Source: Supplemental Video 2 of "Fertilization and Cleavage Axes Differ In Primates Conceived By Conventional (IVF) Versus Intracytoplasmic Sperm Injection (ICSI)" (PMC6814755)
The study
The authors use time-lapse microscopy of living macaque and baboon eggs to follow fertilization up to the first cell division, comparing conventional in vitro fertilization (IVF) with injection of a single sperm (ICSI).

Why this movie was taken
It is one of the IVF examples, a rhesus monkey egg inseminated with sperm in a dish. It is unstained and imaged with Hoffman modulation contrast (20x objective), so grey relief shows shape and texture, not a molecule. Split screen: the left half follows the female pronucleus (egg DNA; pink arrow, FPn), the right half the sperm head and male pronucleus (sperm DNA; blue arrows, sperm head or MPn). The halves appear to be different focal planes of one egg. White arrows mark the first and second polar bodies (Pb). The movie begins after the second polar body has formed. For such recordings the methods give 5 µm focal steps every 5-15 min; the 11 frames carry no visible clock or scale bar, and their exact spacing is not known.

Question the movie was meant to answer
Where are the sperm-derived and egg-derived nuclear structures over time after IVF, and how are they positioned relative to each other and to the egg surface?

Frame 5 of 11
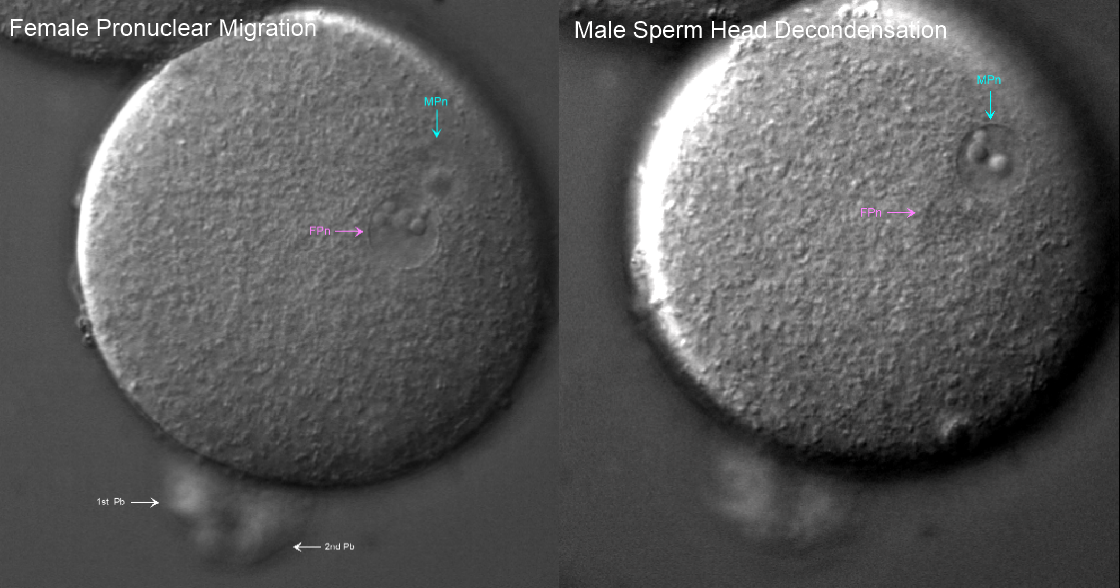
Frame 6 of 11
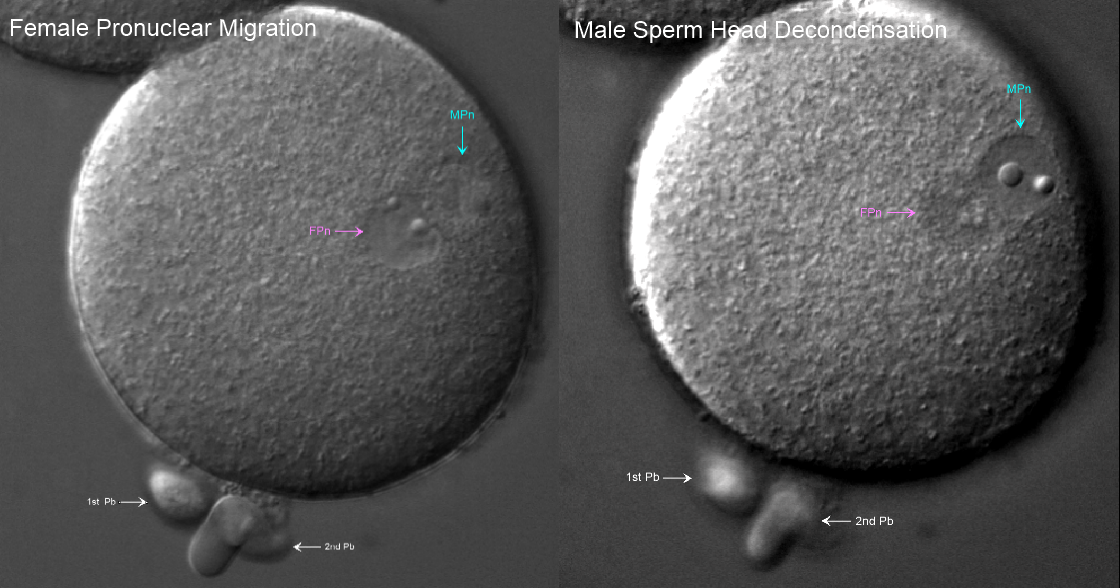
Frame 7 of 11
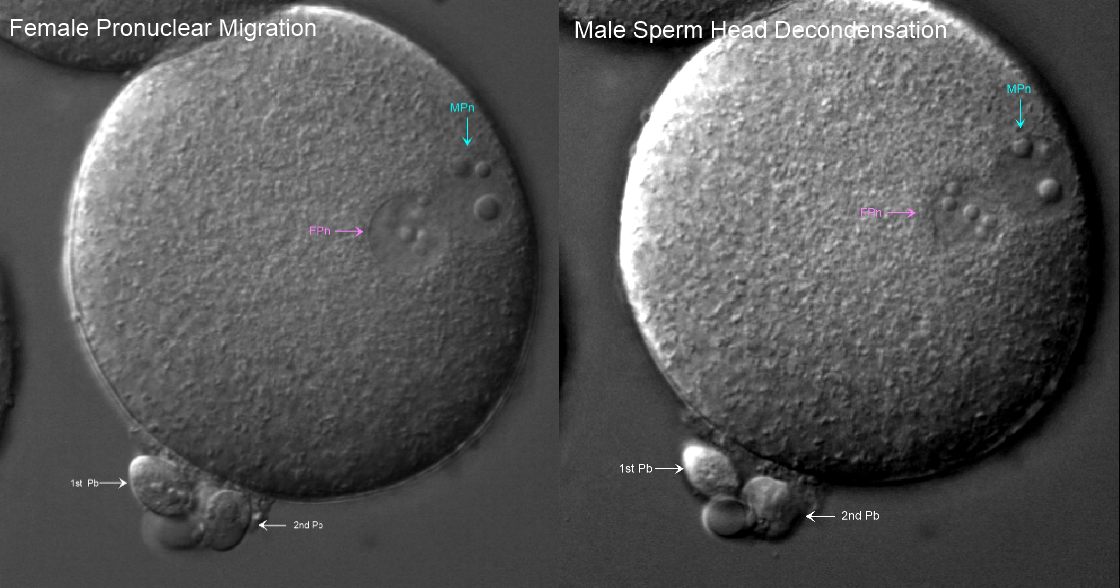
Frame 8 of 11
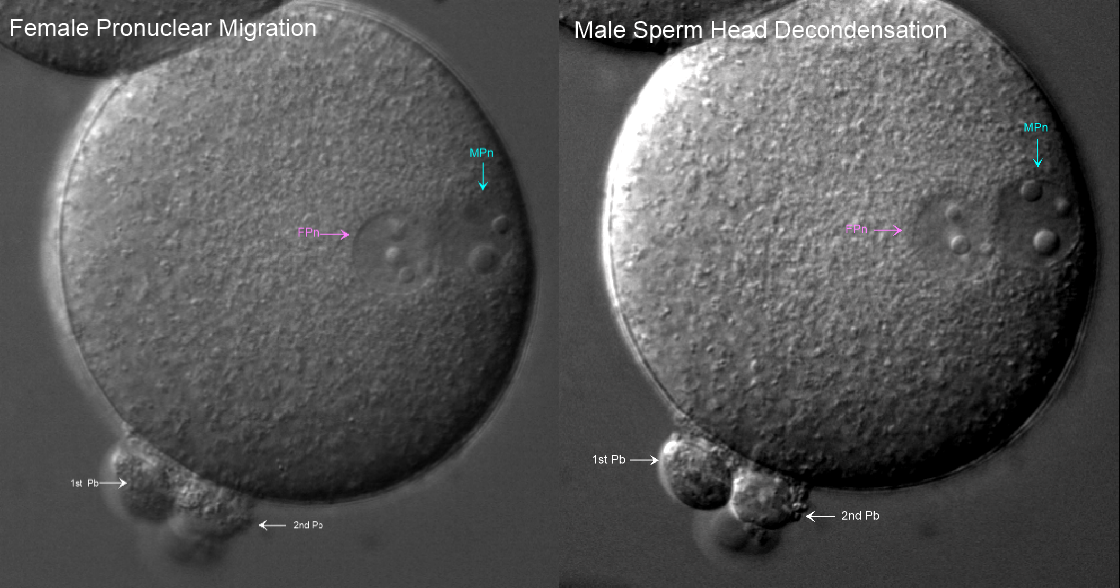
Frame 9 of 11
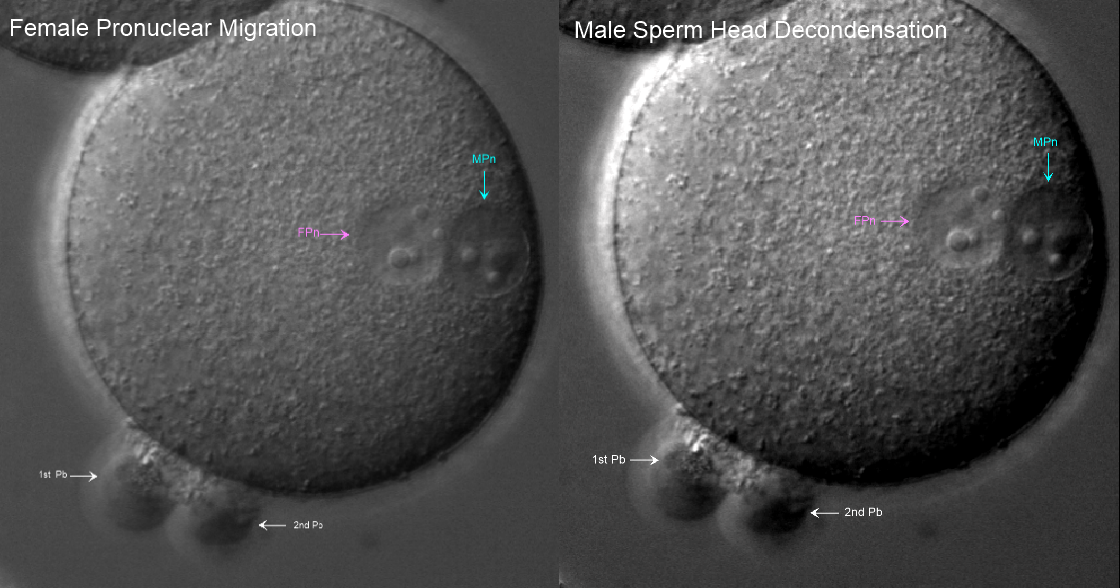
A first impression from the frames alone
The pronuclei meet and stay off-centre in a radial stack, male outermost, with no centring. Seen: from frame 6 the male lies just inside the cortex, with the female on his inner side about halfway to the egg centre, and this holds through frame 11. Known: in mouse zygotes both pronuclei are carried inward, and a growing sperm aster usually tends to centre. Inference: in this egg the aster can gather the female but not centre itself. Possible reasons are a cortical tether on the male, cortical dynein pulling from the near side, a small or asymmetric aster, or the apparent lack of a zona. Centring after the movie ends is also possible.

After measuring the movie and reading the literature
Sperm and egg nuclei stay off-centre in monkey egg
In this one monkey egg the sperm nucleus stays just under the surface with the egg nucleus on its inner side and the pair does not move to the centre while filmed; the source paper already reports this arrangement for all five of its IVF eggs.

What is in the movie. In the single IVF egg measured, the observation holds in 6 of 6 frames from 6 to 11. The male pronucleus sits at 0.71-0.77 of the egg radius and the female at 0.37-0.43, with their axis 1-16 degrees from radial; the separately marked right half agrees. Their midpoint stays at 0.54-0.60 with no inward trend. Frame 5 counts against the stated start: the nuclei are apposed in projection but at different depths, about 35 degrees off radial.

How long the stack lasts is unknown. By eye, frames 7 and 11 are Fig. 1 panels labelled 15h 0m and 15h 15m, which cannot fit five frames at the stated 15 minutes each. The movie also stops before nuclear breakdown.

Repetition. No second IVF movie was tested. Of five ICSI movies, three show a clearly off-centre pair, one probably does, and one does not. Only two have the radial, male-outermost order. This matches the paper's own counts: 5 of 5 IVF zygotes radial, but 22 of 52 after cortical ICSI. Because the ICSI eggs have a zona, loss of the zona is not needed for eccentricity.

Cause. Nothing in this movie tests it: there is no tubulin label, inhibitor or 3D stack. The paper's controls favour a cortical hold that belongs to the male. Androgenotes have peripheral male pronuclei in the three panels shown, sperm-factor parthenogenotes inner ones, and a pair formed around centrally injected sperm moves outward. Evidence against an absolute rule exists too: one parthenogenote's pronucleus moves to the cortex without sperm, some ICSI pairs drift away, and pairs in two S1 examples look fairly central. Late centring in this egg is unlikely but open, because one IVF anaphase spindle looks near the middle while the others are off-centre. The first reader's interpretation is therefore partly supported: no centring is seen and a cortical hold is plausible; dynein, actin and aster size are untested; the zona idea is disfavoured.

Novelty. None. This video's caption states the arrangement, Fig. 1B shows the same egg, Table 1 counts it, and the Discussion contrasts it with mouse and most human zygotes and says the mechanism is unknown. Mouse work describes the opposite, inward migration. Only the radial fractions here are additional.

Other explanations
1. Missing zona prevents centring: about 0.03. For: no zona seen in this egg. Against: 3 of 5 zona-intact ICSI eggs are clearly eccentric. Zona-free versus intact IVF eggs were not compared.
2. Centring after the movie ends: about 0.12 for this egg, not testable. For: the movie stops before breakdown, and one IVF early-anaphase spindle looks near the middle in its image (S3 B). Against: Table 1 scores IVF orientation by late interphase, and the other IVF mitotic images are off-centre (Fig. 5C-D, S3 A, C).
3. Focus or projection artefact: about 0.03 for frames 6-11. For: single 2D planes. Against: both halves agree, and projection can only shorten the distance from the centre.
4. Small or asymmetric aster, or dynein pulling from the near side: untested; no tubulin or inhibitor data on live pairs. Outward movement of a central pair is hard to explain by a weak aster alone.
5. Passive tether of the male: possible for IVF sperm, which stay at the entry site; does not explain the outward movement after central injection.

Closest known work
PMC6814755 (opened): nearest; same egg, same arrangement, 5/5 IVF zygotes, with androgenote/parthenogenote comparison. Left as new: only the radial fractions measured here.
PMC7864974 (opened, passages): mouse pronuclei are moved inward by cone flattening and actin, then microtubules and dynein; opposite outcome.
PMC8563290 (opened, passages): bovine zygotes with paternal centrosomes often show incomplete pronuclear migration; about distance between pronuclei, not a cortical stack.
PMC7072840 (opened, one passage returned): aster positioning review; nothing on this case seen.
PMC4725770 (not opened, abstract): mouse F-actin centring.
Human cortical or intermediate pairs: known only via the source Discussion.

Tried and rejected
Radial stack at frame 5: rejected (35-38 deg). Zona loss as necessary cause: rejected. Focus artefact for frames 6-11: rejected, both halves agree. Duration from figure clocks: abandoned, labels conflict with the frame interval. Male-only cortical affinity as an absolute rule: weakened by the parthenogenote in S5 B. Pronuclei were not segmented automatically; positions are hand marks. The decoded Video 7 frames do not show the tumbling described in its caption.

